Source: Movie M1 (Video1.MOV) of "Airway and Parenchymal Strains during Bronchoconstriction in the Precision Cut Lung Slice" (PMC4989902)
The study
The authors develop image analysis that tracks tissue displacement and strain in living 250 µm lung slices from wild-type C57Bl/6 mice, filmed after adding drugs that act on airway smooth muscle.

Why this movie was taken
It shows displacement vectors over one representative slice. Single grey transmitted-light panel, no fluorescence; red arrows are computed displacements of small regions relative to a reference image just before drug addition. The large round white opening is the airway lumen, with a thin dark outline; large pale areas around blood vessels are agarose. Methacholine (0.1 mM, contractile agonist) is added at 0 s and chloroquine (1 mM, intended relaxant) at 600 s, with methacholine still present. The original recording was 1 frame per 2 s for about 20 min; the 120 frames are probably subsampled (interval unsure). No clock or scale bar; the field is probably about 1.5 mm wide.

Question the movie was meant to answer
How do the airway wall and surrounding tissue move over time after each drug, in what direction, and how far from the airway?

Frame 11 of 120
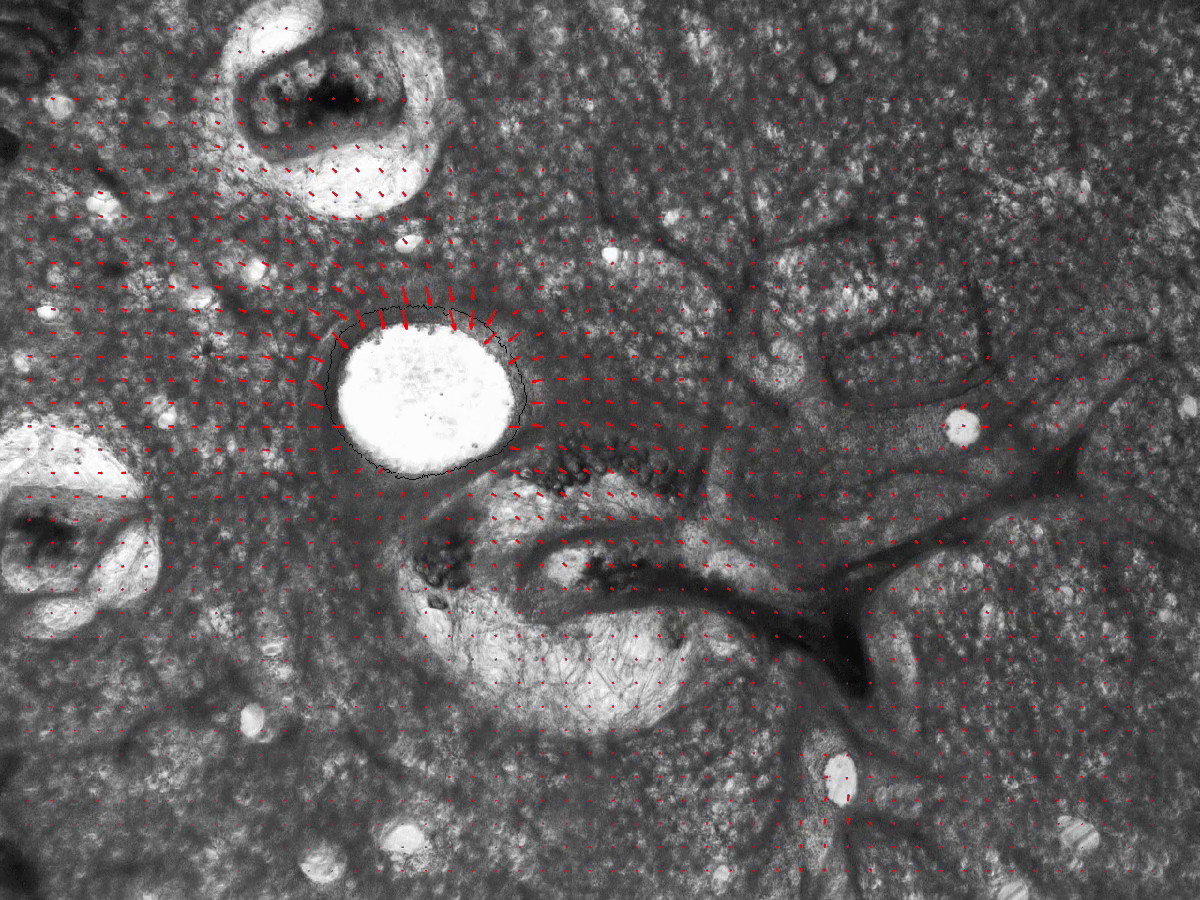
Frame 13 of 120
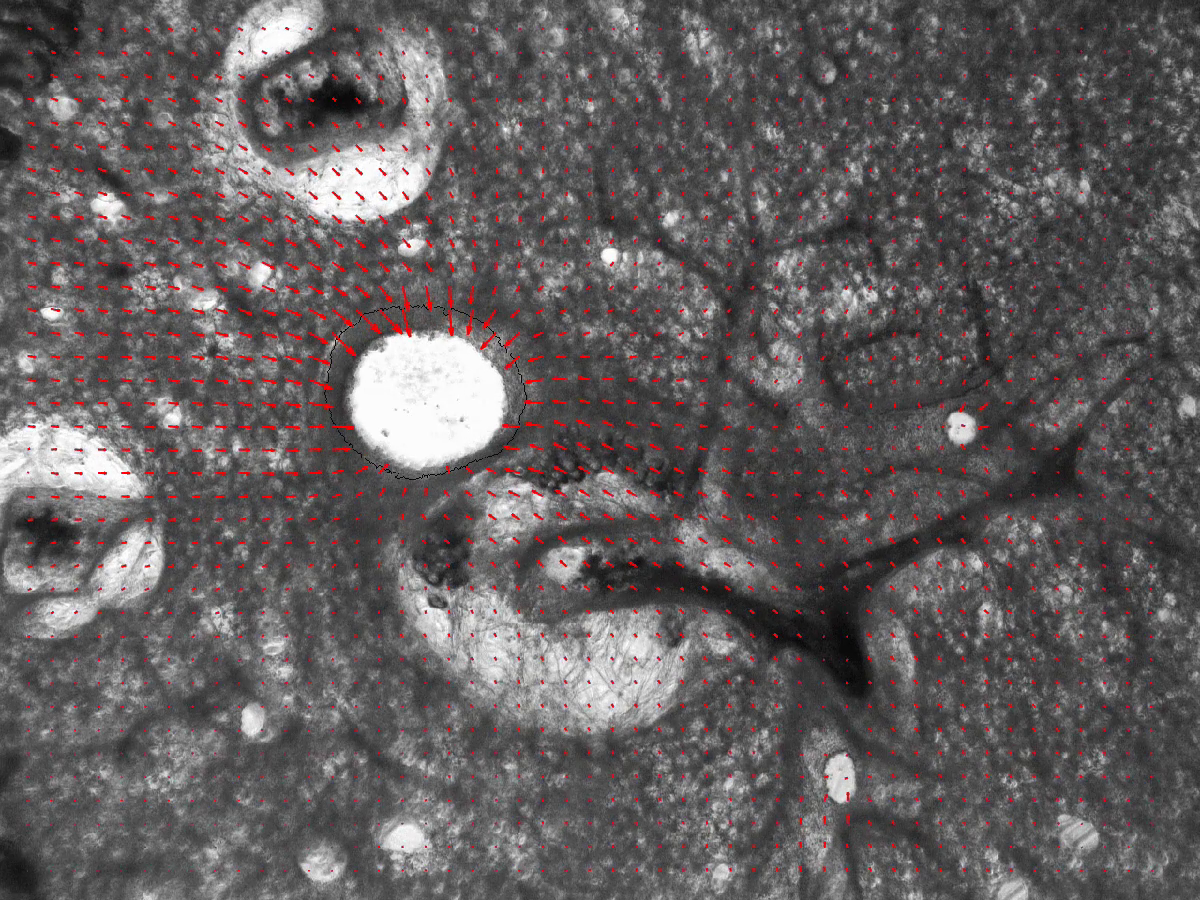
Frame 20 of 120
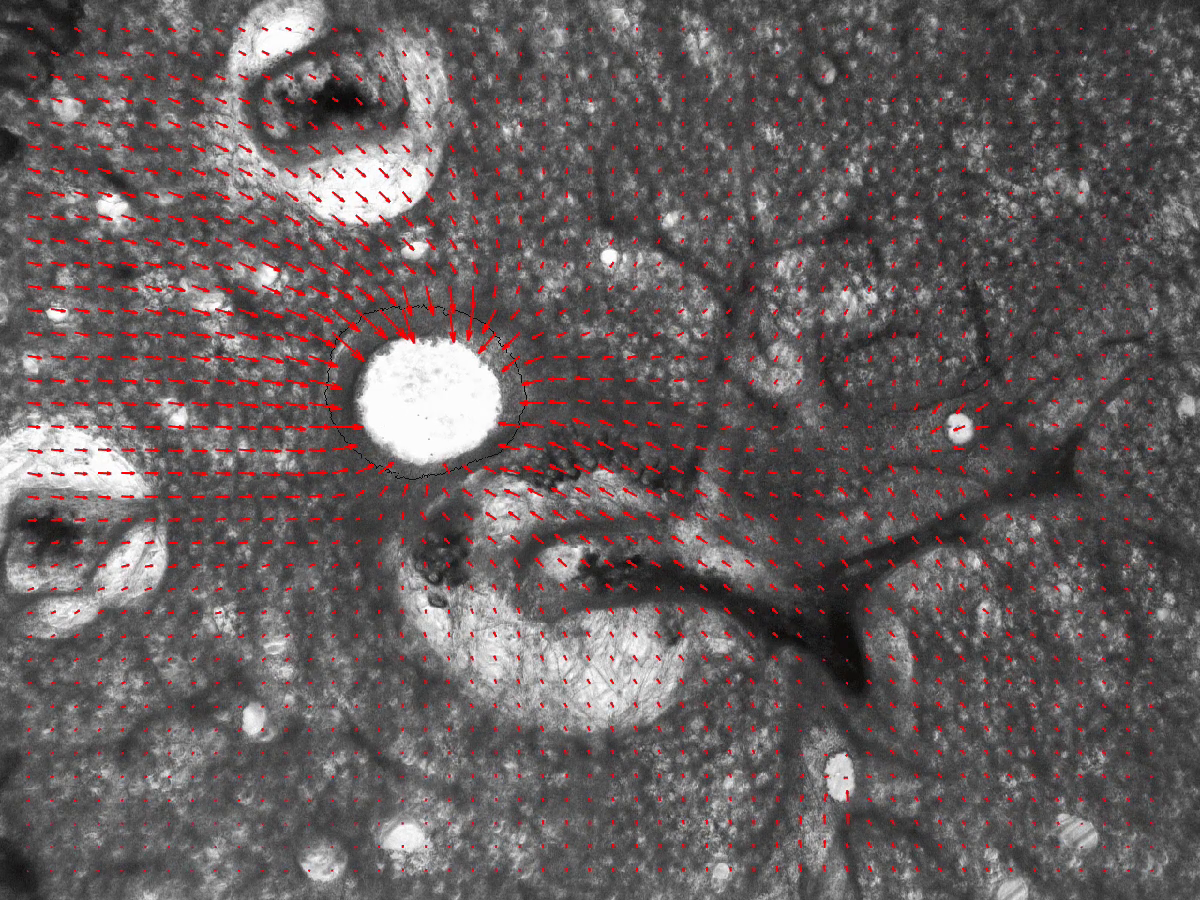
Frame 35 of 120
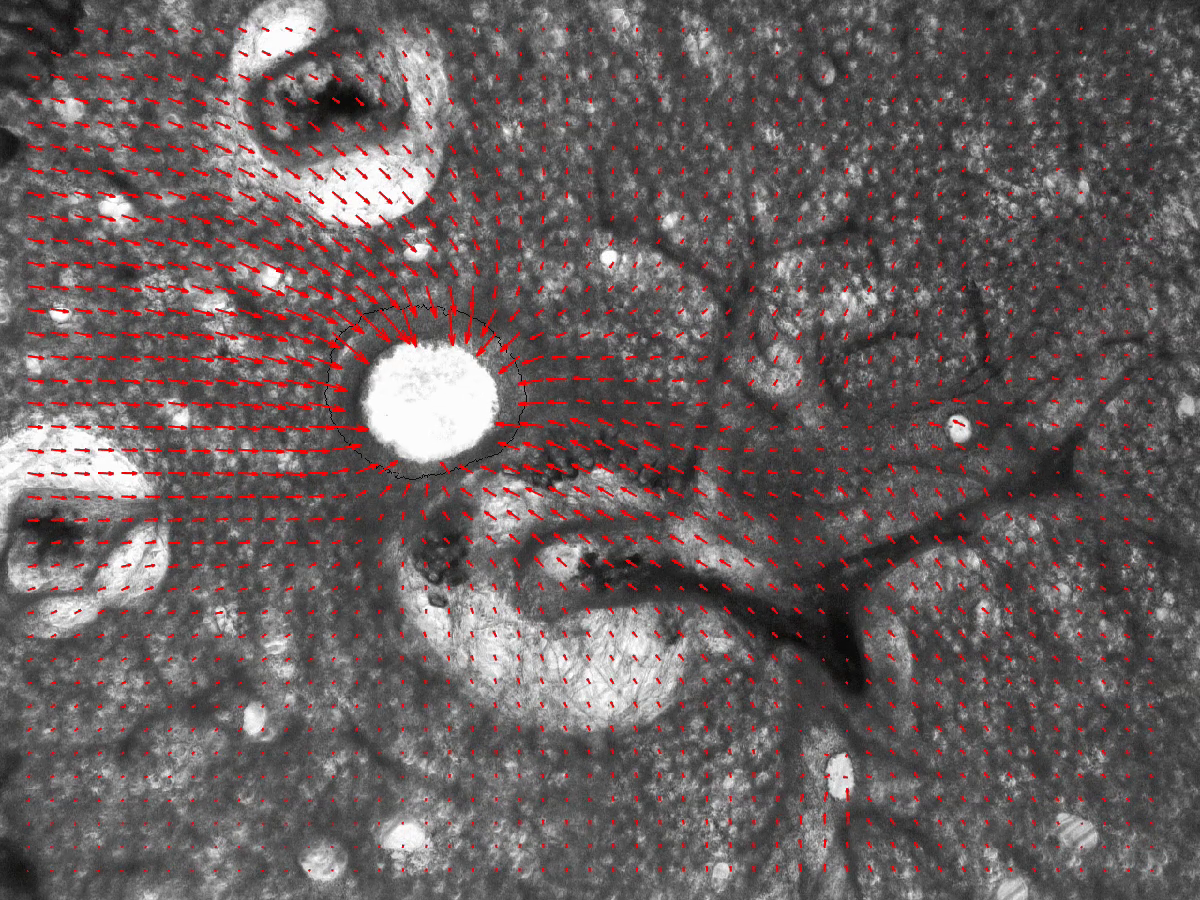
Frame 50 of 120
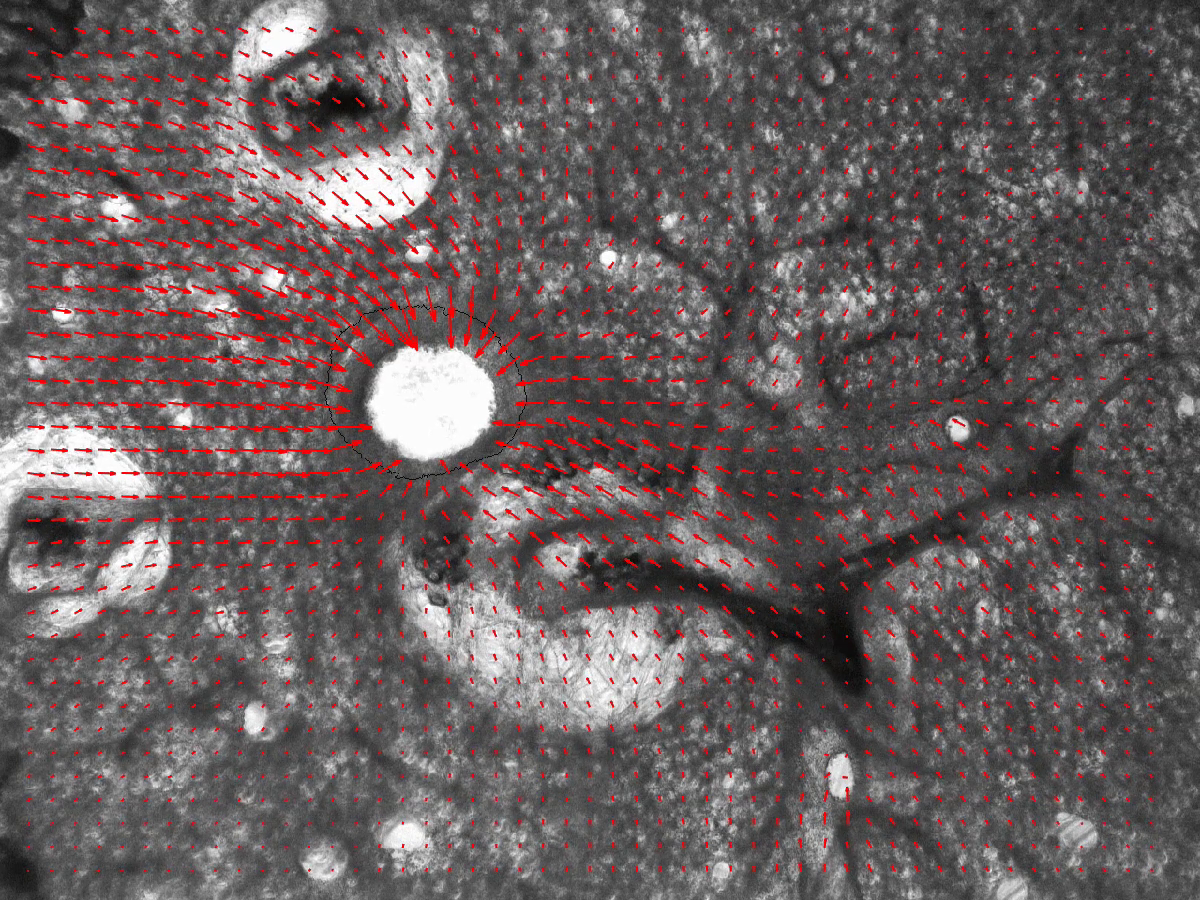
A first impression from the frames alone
Separate small openings contract and reopen in step with the main airway but to different extents. Seen: both openings start narrowing with the main lumen, creep with it, lose about 75% and 50% of their area against about 60% for the main airway, and widen in the same frame, 63. Small bright airspaces elsewhere, such as those on the far side below the airway, show no obvious matching narrowing. Inference: losses this large in tissue that moves only modestly suggest their own muscle and not passive squeezing, so the field has at least three contractile sources. The displacement map would then not be the response to one airway. The unequal narrowing may reflect muscle amount, tethering, or the angle of the cut.

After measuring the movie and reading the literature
Three separate openings contract in one lung slice
In one lung slice two small openings away from the main airway narrow by about three quarters and one half and reopen with it, one of them starting before the main airway moves, so the film shows at least three pulling points; the authors had already named one of the two as a small contractile airway.

What cannot be tested here comes first: nothing was stained, no tissue was cut and no multi-ring model was fitted, so the muscle in the small openings is inferred. Everything below concerns one slice and two small openings.

The narrowing is real. The main airway loses 59-60% of its lumen, the right-hand opening (A) 74-75% and the lower one (B) 51-52%; all three widen at frame 63 when chloroquine acts. The values hold across thresholds and there is no focus jump at onset. None of six control airspaces narrows comparably, though only one gives a clean trace at both thresholds, and one in tissue pulled by the main airway loses about 22% at one threshold.

Do the openings contract or are they squeezed? Onset is the best evidence. At frame 8 B has lost 11% while the main airway and A have not moved. At frame 9 loops just outside A and B shrink 14% and 13%, eleven other loops stay within 1.2%, and the tissue rings further out are not compressed. The authors' strain movie shows islands at both openings before any bridge to the main airway. Both therefore begin as local sources, three in all with the main airway.

Peak contraction is less clean. By frame 62 the tissue round A is itself compressed by 5-12%, and a hole-free point on the strand toward the main airway by up to 14%. Part of A's 75% may be regional squeezing, amplified at a hole. B's surroundings compress only 0-3%. The first reader's inference from size of loss is thus weak for A, and its conclusion rests on onset instead. 'In step' is nearly right: B leads by one frame, A and main start in the same interval, and half relaxation comes last in B. Drug arrival could explain B's lead.

The paper already holds the main point. It calls the structure on spoke e 'another small contractile airway', by position A, and says that it redistributes strain. Figure 4B also plots a hot spot at B, but the text counts only one smaller contractile airway. Figures 1B and 5 follow the main airway alone. Stills of two of three supplementary slices show strain at other openings, untested as contraction. Beyond the source, the nearest opened paper reports unequal narrowing of large and small guinea-pig airways.

What remains is the lumen curves, a probable third airway at B and its one-frame lead. Interest is low.

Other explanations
1. Squeezing by the main airway as the sole cause: about 2% for B (it moves first), about 6% for A. For: A's strand is compressed at peak; c5 loses up to 22%. Against: at frame 9 A's annuli are uncompressed, and hole-free t4 and t5 toward main shrink under 1%. As a partial contributor to A's peak loss: likely. 
2. The dark branching vessel or strand itself contracts and closes the openings: about 5%. For: they lie beside its limbs and compressive strain follows it. Against: early flow is centred on the openings; in rat slices acetylcholine contracted airways without basal vascular effect (abstract of PMC1592489, a check, not opened). 
3. The openings are vessels: about 4%; nothing stained. The authors call A an airway. 
4. Artefact of focus, threshold or arrows: under 2%. 
5. B's lead comes from drug arriving from its side, not from its muscle: cannot be separated; does not affect the claim of a local source.

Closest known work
PMC4989902 (opened, source): same slice; names A as contractile and states that it reshapes the strain field; hot spot at B plotted but unnamed. Left as new: lumen curves of A and B, B as a probable third source, its one-frame lead. 
PMC6459292 (opened, passages): guinea-pig slices, large airways (>150 um) constrict 89.7%, small 48.6%. Same: unequal narrowing of airways by size. Differs: species, group means, not paired in one field; here the smaller A narrows more and B less than main. 
PMC10279852 (opened, passages): mouse airways of generation four to five, about 0.2 mm, contract most (citing Bai 2007). Same: extent depends on generation. Differs: no simultaneous airways. 
PMC3995634 and PMC5209351 (opened, passages): mouse slice airway narrowing; chloroquine relaxation in the first. 
Ma and Bates 2014 on adjacent airways: seen only as a citation; not openable. PMC1592489: abstract only.

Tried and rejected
First segmentation merged arrows and bright tissue with B, discarded; the first fix gave no output, rerun as a check. An onset order B, A, main with 'small ones relax first' was dropped: A against main is below the frame interval, and B is slowest to half relaxation. Size of loss as proof of own muscle was dropped for A after the annulus test. Loops at c5 reach into the main airway's pulled zone and show +20% in one annulus at frame 62, so they are not a clean control there. Searches found no paired within-slice timing study: weak negative, titles and abstracts only.

